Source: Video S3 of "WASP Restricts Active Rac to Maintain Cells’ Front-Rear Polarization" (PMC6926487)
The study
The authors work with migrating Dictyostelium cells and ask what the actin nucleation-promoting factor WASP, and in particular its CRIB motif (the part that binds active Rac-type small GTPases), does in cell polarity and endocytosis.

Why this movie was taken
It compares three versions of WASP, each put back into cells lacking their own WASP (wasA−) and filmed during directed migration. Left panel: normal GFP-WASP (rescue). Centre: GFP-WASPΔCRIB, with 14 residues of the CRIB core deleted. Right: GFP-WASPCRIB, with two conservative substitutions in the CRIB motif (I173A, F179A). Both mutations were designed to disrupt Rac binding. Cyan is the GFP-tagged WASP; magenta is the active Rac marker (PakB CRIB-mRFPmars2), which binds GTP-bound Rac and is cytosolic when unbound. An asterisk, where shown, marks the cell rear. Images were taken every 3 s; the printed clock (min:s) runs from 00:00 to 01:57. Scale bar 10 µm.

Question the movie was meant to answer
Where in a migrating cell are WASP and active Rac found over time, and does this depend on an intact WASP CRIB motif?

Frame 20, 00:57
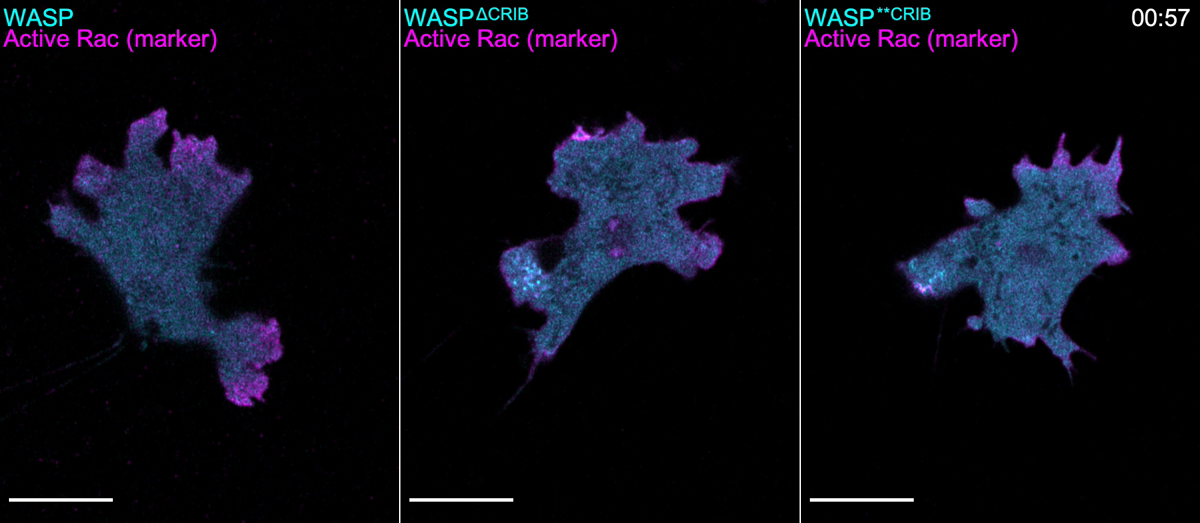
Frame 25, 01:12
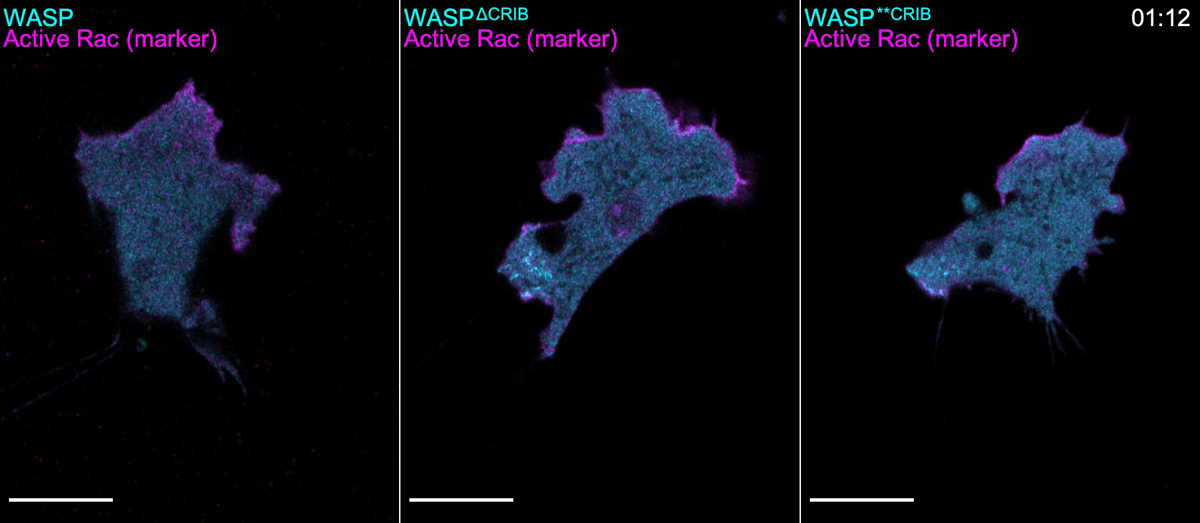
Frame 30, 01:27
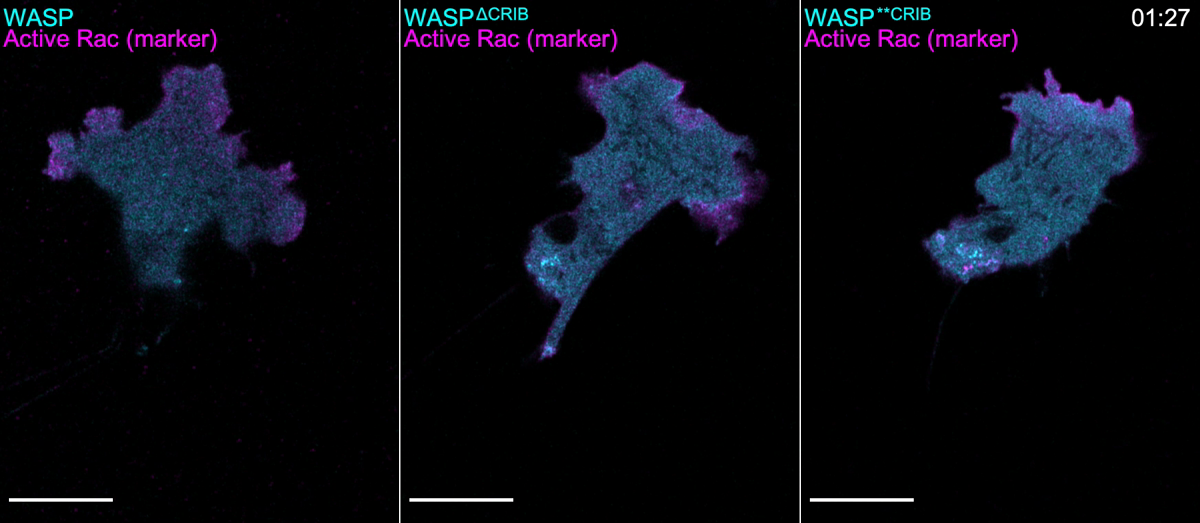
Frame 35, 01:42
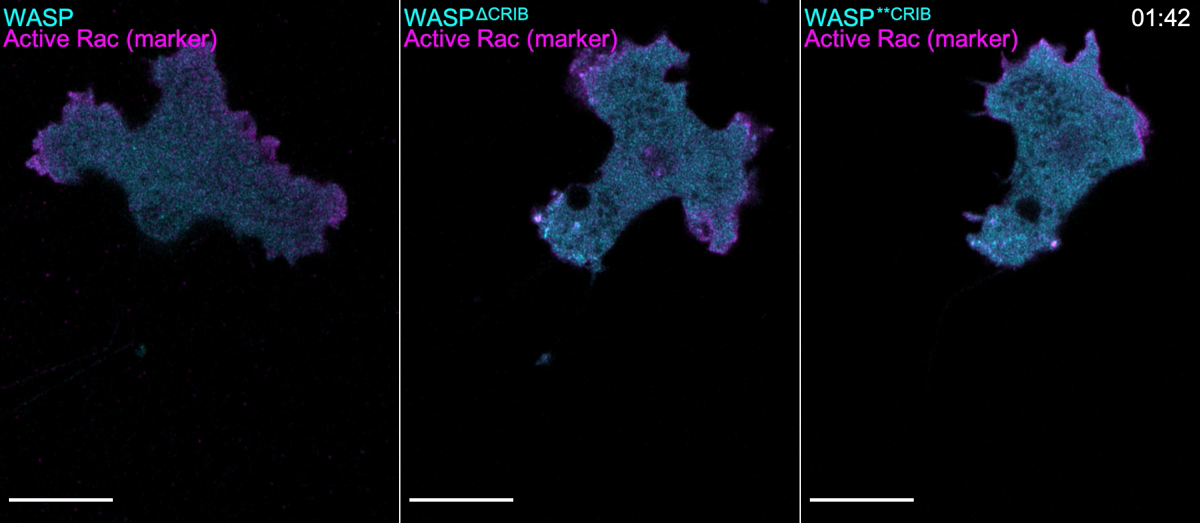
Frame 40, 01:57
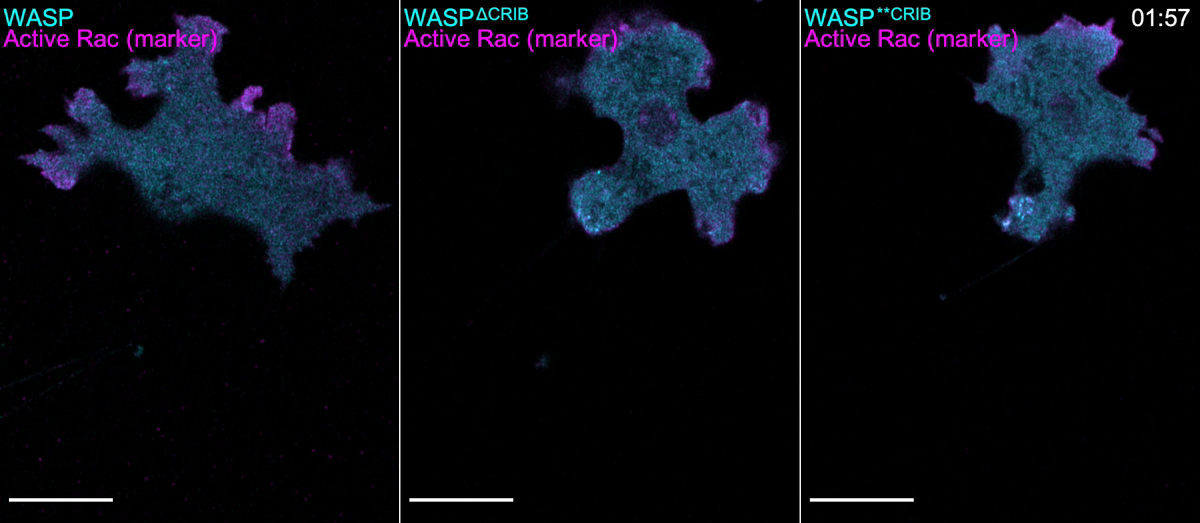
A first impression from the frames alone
Misplaced Rac makes small, stunted nubs at the tail corners that contain WASP and never become pseudopods. From about 01:36 the CRIB tail carries short projections on opposite flanks, with bright Rac marker and some WASP, and ΔCRIB shows small WASP- and Rac-positive nubs until they are resorbed near the end. Front pseudopods in the same cells also carry high Rac marker but mostly diffuse WASP, and grow to several micrometres. So the same active Rac seems to give a different structure at the rear. The nubs could be limited by rear myosin II and membrane tension, by a shortage of SCAR/WAVE there, or could be built by WASP itself. This could also be folding of a shrinking tail. The cause is inference.

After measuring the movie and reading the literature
Small Rac-rich bumps ride on mutant tails
In one cell of each of two Rac-blind WASP mutants, the retracting tail carries short bumps rich in active Rac that mostly ride along with it and are not seen growing into new fronts before the film ends.

First, what could not be tested: these films have no actin, SCAR or myosin marker together with the Rac marker on mutant tails, so the cause of the bumps is open. My automated count across genotypes failed its positive control and at face value went the other way.

The bumps are real in 1 of 1 CRIB cell and 1 of 1 ΔCRIB cell. In CRIB a finger about 2 µm long shows on the left flank at frame 34 and a knob on the right at frames 33-34; both stay, altered, to the end. The ΔCRIB bulb has similar nubs in frames 33-38 and is smooth by frame 40. Mean Rac reaches 1.8-2.0 times the cell median. The one rescue tail has no Rac-positive bump in six measured frames.

The nubs mostly ride. Most of the left finger stands on ground the cell covered 6-9 s before, and the right Rac spot, after a possible 1.4 µm jump, stays 4.1-4.5 µm from the tail vacuole until frame 38, then drifts to 5.4 µm. Real growth is small or absent, though late elongation is not excluded.

I first read the left finger as Rac first, WASP later. A control weakens this: thin retraction fibres have equally low WASP, and at equal rim depth the nub's WASP is no higher than the rest of the tail rim. Its Rac is above the tail rim in frames 34-38 but below it in frames 39-40. So a special WASP-bearing structure is not shown for this nub; the right nub does have WASP-bright spots.

Other movies help a little, one cell each and by eye. A wasA- cell carries Rac ridges and short fingers on its tail, so WASP is not needed for such structures. Knobs on mutant tails in Video S2 contain F-actin. Fig. 1B shows SCAR/WAVE at wasA- rears, against a plain SCAR shortage.

The best reading (about 60%, inference) is surface relief of the rear Rac, SCAR and actin aggregate the authors describe, shaped partly by retraction. Passive folds or remnants are a serious rival (about 30%). Limits from myosin or tension are untested; tail myosin II is already perturbed without WASP (PMC5800805). "Never become pseudopods" is true only for the 12-21 s before the film ends.

The source paper shows such nubs in Fig. 5C and a knob in Fig. 5D without remark and describes the rear aggregate; Figs 6 and 7 add no nub description. What is left is a modest detail of a known defect, in one cell per mutant.

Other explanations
1) Passive remnants of retraction or folds (about 30%). For: left finger mostly on ground already covered; right nub keeps a nearly constant distance from the vacuole f34-38; two stacked membranes in a fold would raise a membrane marker. Against: rescue tail rim shows no such enrichment (Rac 0.48-0.63, Rac/WASP 0.6-0.83) and comparable knobs hold F-actin. The fold is not excluded.
2) Built by WASP (about 5%). Against: wasA- cell has similar ridges and fingers; CRIB-mutant WASP makes no pseudopods without SCAR, only spikes (Fig. 7D, F). For: all mutant WASP puncta carry Arp2/3 and F-actin (Fig. 4), and the right nub has WASP-bright spots.
3) SCAR shortage at the rear (about 5%). Against: Fig. 1B shows SCAR at wasA- rears; not measured in CRIB mutants.
4) Kept small by myosin II or tension: untested, compatible with the first two; myosin II at wasA- tails is itself perturbed (PMC5800805).
5) Drift, bleaching or display: unlikely; debris is nearly stationary and values are relative to the same frame.

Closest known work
PMC6926487 (opened; source, nearest): same rear Rac, SCAR and actin structures, nubs visible in Fig. 5C; short protrusions and their movement not described. PMC5800805 (opened in part): wasA- cells have normal pseudopods, poor tail retraction, exaggerated tails and perturbed tail myosin II; no Rac marker or nubs in the passages read. PMC4598863 (abstract only): ForA-built rear cortex impedes unproductive blebbing; different gene and structure. PMC7380942 (abstract only): Rho GTPase waves at both edges, different system. Left as new: only the shape and riding motion of the bumps, in one cell per mutant.

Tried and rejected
Rac-before-WASP order, claimed in my first draft: withdrawn, because thin fibres have equally low WASP and rim-matched WASP in the nub does not exceed the tail rim elsewhere. The Rac/WASP ratio is not free of thickness, since Rac marker is on membrane and WASP mostly cytosolic. Comparison of nub and front ratios has the same limit.
Automated rear-nub count: rescue 0.60, ΔCRIB 0.48, CRIB 0.30 per frame, which goes against the claim at face value; it counts pseudopods swept sideways and finds only 3 of 63 wasA- frames (fewer than WT, 6 of 63) despite visible ridges, so it fails its positive control. The windowed version separates this movie's rescue and CRIB tails but misses most wasA- ridges and picks up Rac-positive lobes in WT f12-16 (1.4-1.7x). No count-based claim across genotypes is made. New-ground maps for the right nub (46-111 px per frame in f33-37) cannot separate growth from the swing of the tail.

